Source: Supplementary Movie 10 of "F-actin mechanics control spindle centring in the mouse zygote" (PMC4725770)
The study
The authors fertilise mouse oocytes in vitro, inject the one-cell embryos with RNAs coding for fluorescent probes, and film them live by spinning-disk confocal microscopy. They ask how the maternal and paternal chromosomes, first held in two separate pronuclei, and then the spindle are positioned in a cell that lacks true centrosomes and astral microtubules, and they test what the cytoskeleton and the cell cortex contribute.

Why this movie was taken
It is part of the basic description of untreated control embryos. One embryo expresses GFP-UtrCH, a probe that binds F-actin. Contrast is inverted: the darker the signal, the more probe. Chromosomes and microtubules are not labelled. There is a single panel showing one confocal plane, with one image every 20 min (about 10 frames) and no printed clock. The authors use it to follow actin through the first mitosis, from the pronucleus stage. Scale bar 10 µm.

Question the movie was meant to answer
How is F-actin organised in the cytoplasm and at the cortex of the one-cell embryo, and does this organisation change during the first mitosis?

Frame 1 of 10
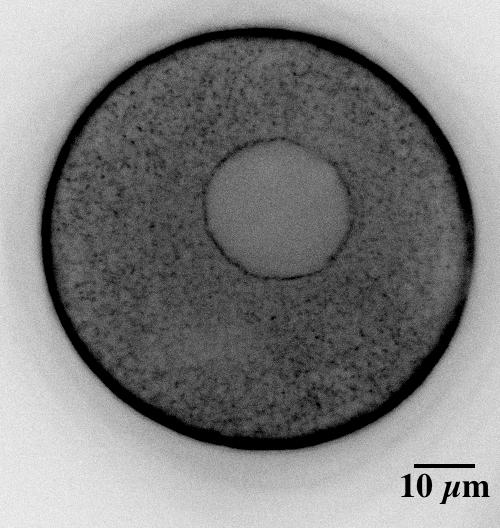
This is a mouse zygote in interphase, about 70 µm across, with its actin in two main pools: a dense shell under the plasma membrane and a sparser network through the cytoplasm. GFP-UtrCH binds strongly and almost continuously along the cortex, somewhat less along one flank. The cytoplasm carries a fine, speckled mesh whose dots could be filament nodes or actin-coated vesicles. In mouse oocytes, formin-2 and Spire nucleate such a mesh, partly from Rab11a vesicles, and myosin V keeps it moving; in zygotes Rab11a vesicles are largely depleted late in pronuclear migration (PMC7864974), so at this stage the dots may be something else.

An intact pronucleus, roughly 24 µm wide and off-centre, shows that the nuclear envelope has not yet broken down. Its interior has little probe, through low F-actin or exclusion of the probe, while a thin rim of actin lines its surface. The other pronucleus is probably outside this confocal plane, and its parental origin cannot be told here.

Without true centrosomes and astral microtubules to pull on, the embryo must move its pronuclei, and later its spindle, by other means. Other work in mouse zygotes finds that a cytoplasmic microtubule network with dynein carries the pronuclei slowly inward, with help from actin nucleated near the surface (PMC7864974). The mesh here could also transmit forces, and cortical tension could shape the cell and guide division. The next frames test whether either pool is remodelled as the zygote enters mitosis; a single image cannot show movement or force.

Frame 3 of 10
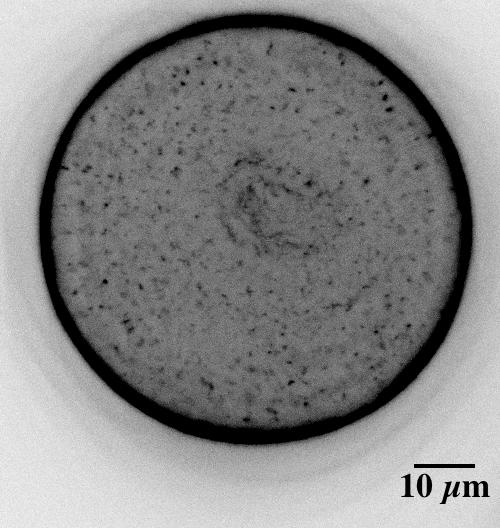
The zygote has probably entered mitosis in the last 20 minutes, and both actin pools have been remodelled. At 20 min the pronucleus was still intact, with its rim and the surrounding mesh unchanged, but a thin actin filament about 5 µm long had appeared in the plane inside it. Mouse preimplantation embryos are reported to build F-actin cables in the nucleus that become denser in prophase (PMC12719554), so this may be part of such a network. By 40 min the smooth rim is gone, which fits nuclear envelope breakdown between 20 and 40 min. A pronucleus drifting out of plane would not explain the changes across the whole cell.

Broken, curved actin strands now lie where the pronucleus was, gathered into an area about 17 µm across, smaller than the former pronucleus. They may be rim or nuclear actin that collapsed inward; reported nuclear networks contract after envelope breakdown and gather the chromosomes. They could instead surround the forming spindle, which is not labelled.

The cytoplasmic mesh has given way to separate dots and short pieces on a paler background. The strongest dots are more frequent than before, so actin between the foci is lost or redistributed while some foci persist or grow. This suggests net filament disassembly or less nucleation, perhaps driven by Cdk1. Mixing in the pronuclear contents would dilute the probe too little to explain this. Meanwhile the cortex looks modestly thicker (about 2.1 to 2.6 µm) and the weaker flank has filled in, so actin or free probe may have shifted there. A sparser mesh might transmit less force to the spindle, but this movie does not measure force.

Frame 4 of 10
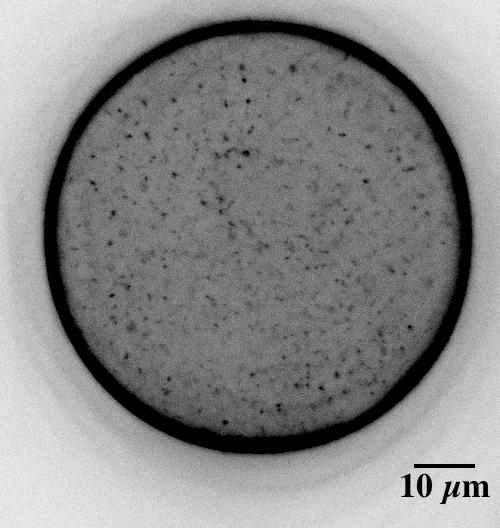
The zygote is probably building its first mitotic spindle, and the actin strands left in its interior are breaking up. Within 20 minutes the nested, curved strands near the former pronucleus have become short pieces and dots, some still in a loose, broken arc, with one curved strand about 5 µm long ending in a strong dot. This could be disassembly of leftover nuclear and perinuclear actin, or the strands could have moved partly out of this plane; a structure around the spindle is not excluded. No complete spindle outline appears in the probe, so the spindle's position cannot be read here.

Elsewhere the cytoplasm stays sparse, with separate dots and no return of the interphase mesh, so the low-actin state lasts as it would if mitotic kinases were holding nucleation down. The cortex remains thick and continuous, but its signal is saturated, so further enrichment would be hidden. The cell is still round, with no elongation or furrow, which suggests that anaphase shape changes have not begun.

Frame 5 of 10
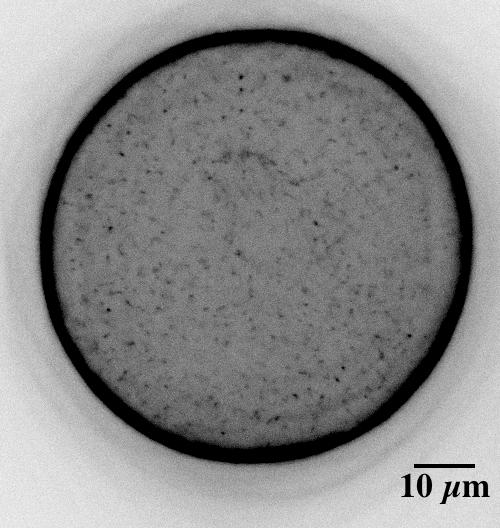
The zygote is still in mitosis with its interior actin low, and it is probably in prometaphase or metaphase, since it remains round with no elongation or furrow. The cytoplasmic mesh has not returned. Many of the strongest dots are weaker or gone, falling by about a third, which leaves finer specks and short pieces. This fits continued turnover with little new nucleation, although dots can also leave a single plane within 20 minutes.

A faint, wavy actin strand, nearly 20 µm long, now lies off-centre, where the short curved strand and its cluster of dots lay before. Some organised actin therefore persists near the former pronucleus, moved back into this plane or reassembled. The strand might border the spindle region or be a leftover from the pronuclear surface, but without labelled chromosomes or microtubules neither can be confirmed.

The cortex stays thick and continuous, with no local gap or band that would mark a future cleavage site.

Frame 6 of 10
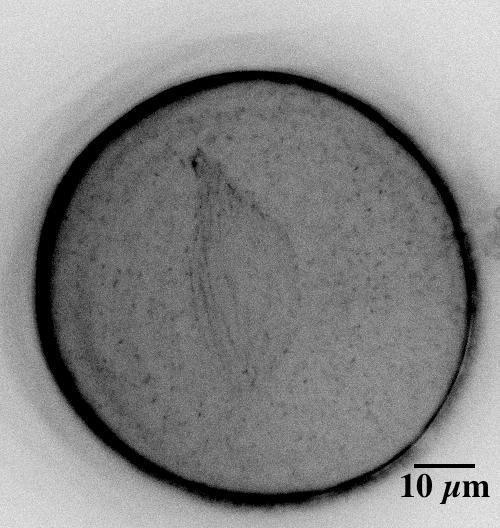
The zygote now has F-actin arranged like a spindle, so it is most likely in metaphase or early anaphase. Fine filaments and rows of dots bow outward between two converging ends, one marked by a dense actin spot, enclosing an area about 37 µm long and 17 µm wide. This is a plausible spindle size for this stage, but microtubules are unlabelled. In mouse oocytes, actin filaments run through and around the meiotic spindle; here they may similarly follow its microtubules or outline its edge. In older preimplantation embryos, branched actin forms a shell around the spindle that restrains its length, but whether one-cell embryos use it is an open question (PMC12719554). The embryo has shifted by about 7 µm, so this array may have formed in the last 20 minutes or only now entered the plane.

The surrounding cytoplasm is sparser still, with strong dots down to about a third of their earlier number, so this actin is a local assembly, not a return of the interphase network; part of the drop could come from the new plane. The cortex, uniformly thick before, is now much thinner along one flank (under 1 µm, against more than 3 µm opposite). That could be local actin loss or weaker recruitment, but a blurred layer lies outside the thin line, so an oblique cut through the cortex is also likely. There is no furrow yet.

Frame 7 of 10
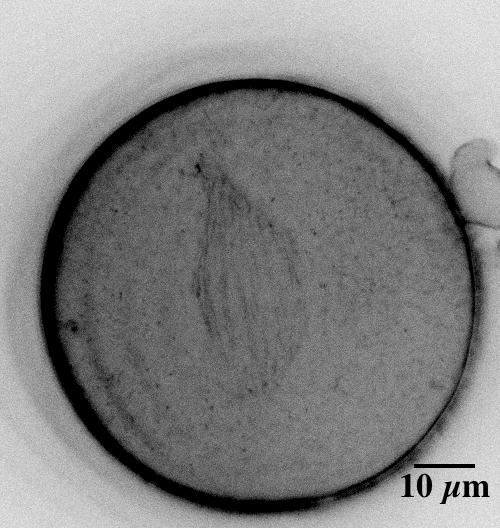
The zygote is most likely holding its spindle in metaphase, with the spindle-associated F-actin persisting and becoming better defined. The actin figure keeps its length (about 38 µm), its width and the dense spot at one end, and more fine, roughly parallel filaments now run through its interior, not only along its edges. That makes a mere outline, or a leftover of the pronuclear surface, less likely. The filaments could follow spindle microtubules, though a small focus shift could also reveal them. No elongation in 20 minutes argues against the early anaphase I allowed at frame 6.

The figure has moved little relative to the cell outline and lies near the cell centre, so the spindle is probably held in place; what holds it cannot be read here. The surrounding mesh stays sparse, with a few streaks beneath the thick cortex. The thin cortical flank persists, making a lasting asymmetry more plausible. The rounded body now beside the zygote is probably a polar body drifting into view.

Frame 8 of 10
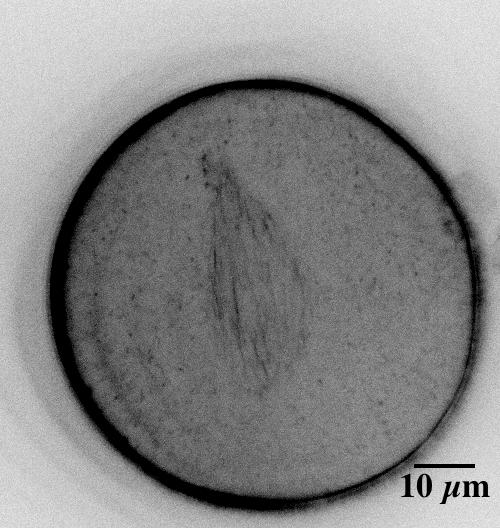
The zygote is still holding its spindle, probably in metaphase, while the F-actin associated with it becomes more bundled. Several filaments inside the figure are now straighter and stronger, running lengthwise toward the converging ends. Actin may be accumulating or cross-linking along spindle microtubules, although a small focus change could add to this. The dense spot at one end has become a short row of dots, so it was probably a loose cluster of actin or actin-coated vesicles rather than a fixed pole structure.

The figure remains about 38 µm long and perhaps slightly narrower, near the cell centre, and the cell is round without a furrow, so anaphase elongation is not evident. The zygote has now spent at least 100 minutes in mitosis if the envelope broke down by frame 3, consistent with the known long first mitosis of mouse embryos.

The surrounding mesh remains sparse, and the thin cortical flank persists. That stable asymmetry has not visibly drawn the spindle toward either side.

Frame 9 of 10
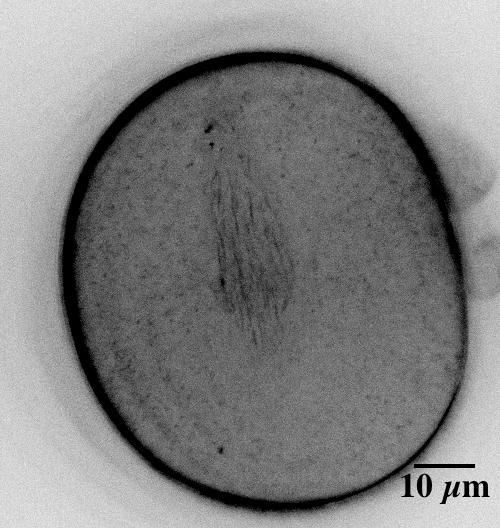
The zygote has probably entered anaphase, because it is elongating along its spindle axis for the first time. It was round at about 71 µm and now measures roughly 76 by 67 µm, with the long axis close to that of the actin filaments. In other dividing cells, such elongation comes with anaphase spindle lengthening and a stiffer, contractile equatorial cortex. The flank beside the polar bodies has flattened, which could be early equatorial contraction or simply contact with them; neither side has a clear furrow.

The spindle-associated F-actin has also changed shape. Its filaments run more nearly parallel over about 30 µm and converge less, and their signal is now strongest close to the cell equator instead of being spread along the array. The dots at one end have condensed and now lie apart from the filament tips. This fits actin between separating chromosomes, but they are unlabelled, and tilt could shorten the array.

The thinnest stretch of cortex, below the polar bodies, is still under 1 µm, but the cortex next to the upper polar body has thickened from about 1.8 to 2.8 µm and the opposite side has thinned slightly. The asymmetry therefore persists but is being remodelled at its edge, though rotation may contribute. The surrounding mesh remains sparse.

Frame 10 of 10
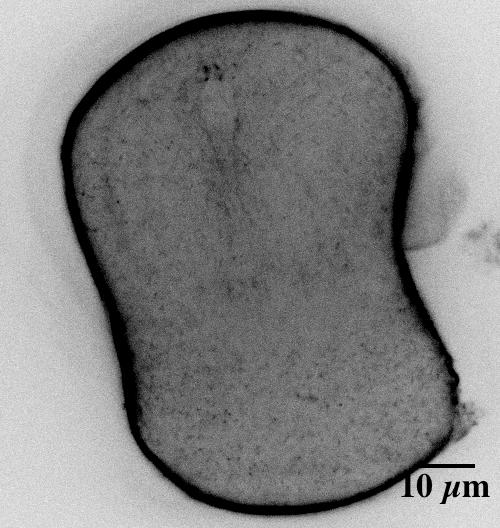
The zygote has passed from anaphase into cytokinesis: it has lengthened to about 84 µm, and its equator has narrowed from about 67 to 50 µm. The indentation is deeper beside the polar body, so the flattening at frame 9 was probably early contraction rather than mere contact. In other animal cells, RhoA-driven actomyosin closes the furrow. F-actin lines the furrow here, but saturation would hide any ring enrichment. The rough cortex on the same flank could be membrane folding or blebbing.

The parallel spindle actin has largely disappeared, leaving faint strands that spread toward one cell pole around a small actin-poor area. That area may hold a separated chromosome mass. The dot cluster beyond it now lies about 7 µm farther from the equator, as expected if it travels with a spindle pole; no matching structure appears in the other half.

Across the movie, cytoplasmic actin thins at mitotic entry, reorganises along the probable spindle, then disperses as the cell cleaves. The finer speckling now could be early mesh regrowth. Division is unfinished.

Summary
The zygote keeps F-actin in a dense cortical shell and in a cytoplasmic mesh, and remodels both as it divides. At 0 and 20 min it is in interphase or prophase: a fine mesh fills the cytoplasm, a thin actin rim surrounds the pronucleus, and at 20 min a short filament lies inside it. By 40 min the nuclear envelope has probably broken down, the mesh has given way to separate dots, curved strands lie where the pronucleus was, and the cortex looks modestly thicker. At 60–80 min the interior stays sparse, with strand remnants, and the cell round. From 100 to 140 min, spindle-like F-actin about 38 µm long lies near the cell centre and becomes more filamentous, while the cortex is thinner on one flank. At 160 min the cell elongates along the filament axis, probably in anaphase, with the filaments strongest near the equator. At 180 min a furrow is closing and most of the spindle-like actin has gone.

In mouse oocytes, a similar mesh carries forces that move organelles, and cortical tension affects spindle position. Whether they do so here cannot be read from this movie.

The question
The movie answers the question partly. It shows clearly that F-actin organisation changes. Before envelope breakdown (frames 1–2), a fine cytoplasmic mesh coexists with a perinuclear rim and a strong, nearly continuous cortex. In early mitosis (frames 3–5), the mesh is replaced by separate dots, which then become weaker and fewer, while the cortex appears thick all round. Later (frames 6–9), filaments form a spindle-like array, which has largely dispersed by cytokinesis (frame 10), when finer speckling in one half may mark early mesh recovery.

Cortical changes are less certain. The signal is saturated, the embryo shifts by about 7 µm between frames 5 and 6, just when the thin flank and the array appear, and a single plane can alter apparent thickness. With one embryo, 20 min intervals and no chromosome or microtubule label, neither the exact mitotic stages nor any positioning role is established.

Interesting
1. F-actin aligns with the probable spindle (frames 6–9) and gains contrast up to anaphase. It might support microtubule bundles or chromosome segregation, restrain the spindle as a peri-spindle shell does in older embryos (PMC12719554), or merely be trapped among microtubules. I am fairly sure of the array, but not of when it first formed, its partner or its function. Co-imaging tubulin and chromosomes in z-stacks, then depolymerising actin or microtubules acutely, would separate these options.

2. A filament appears inside the pronucleus just before envelope breakdown, and strands then gather in a smaller area at the same place (frames 2–3). They may belong to a contracting nuclear actin network, known from preimplantation embryos (PMC12719554), or the strands may be collapsed rim. Both structures are clear, their connection is a guess. Imaging nuclear actin and chromosomes every minute through breakdown would test it.

3. A cluster of actin dots stays near one end of the array and lies farther from the equator at cytokinesis (frames 6–10). It could be actin-coated vesicles or a pole-associated assembly inherited by one daughter. Its persistence is fairly convincing; its one-sidedness is not, since a matching cluster could lie out of plane. Volumetric imaging with Rab11a and pericentrin markers would test this.

4. The furrow is deeper beside the polar body, about 6 µm against 2 µm opposite (frame 10). Contact, or local cortical differences, might bias ingression. The asymmetry is clear in this plane, but its cause is unknown. Imaging active RhoA and myosin II in several embryos, with the polar body displaced or removed, would test it.

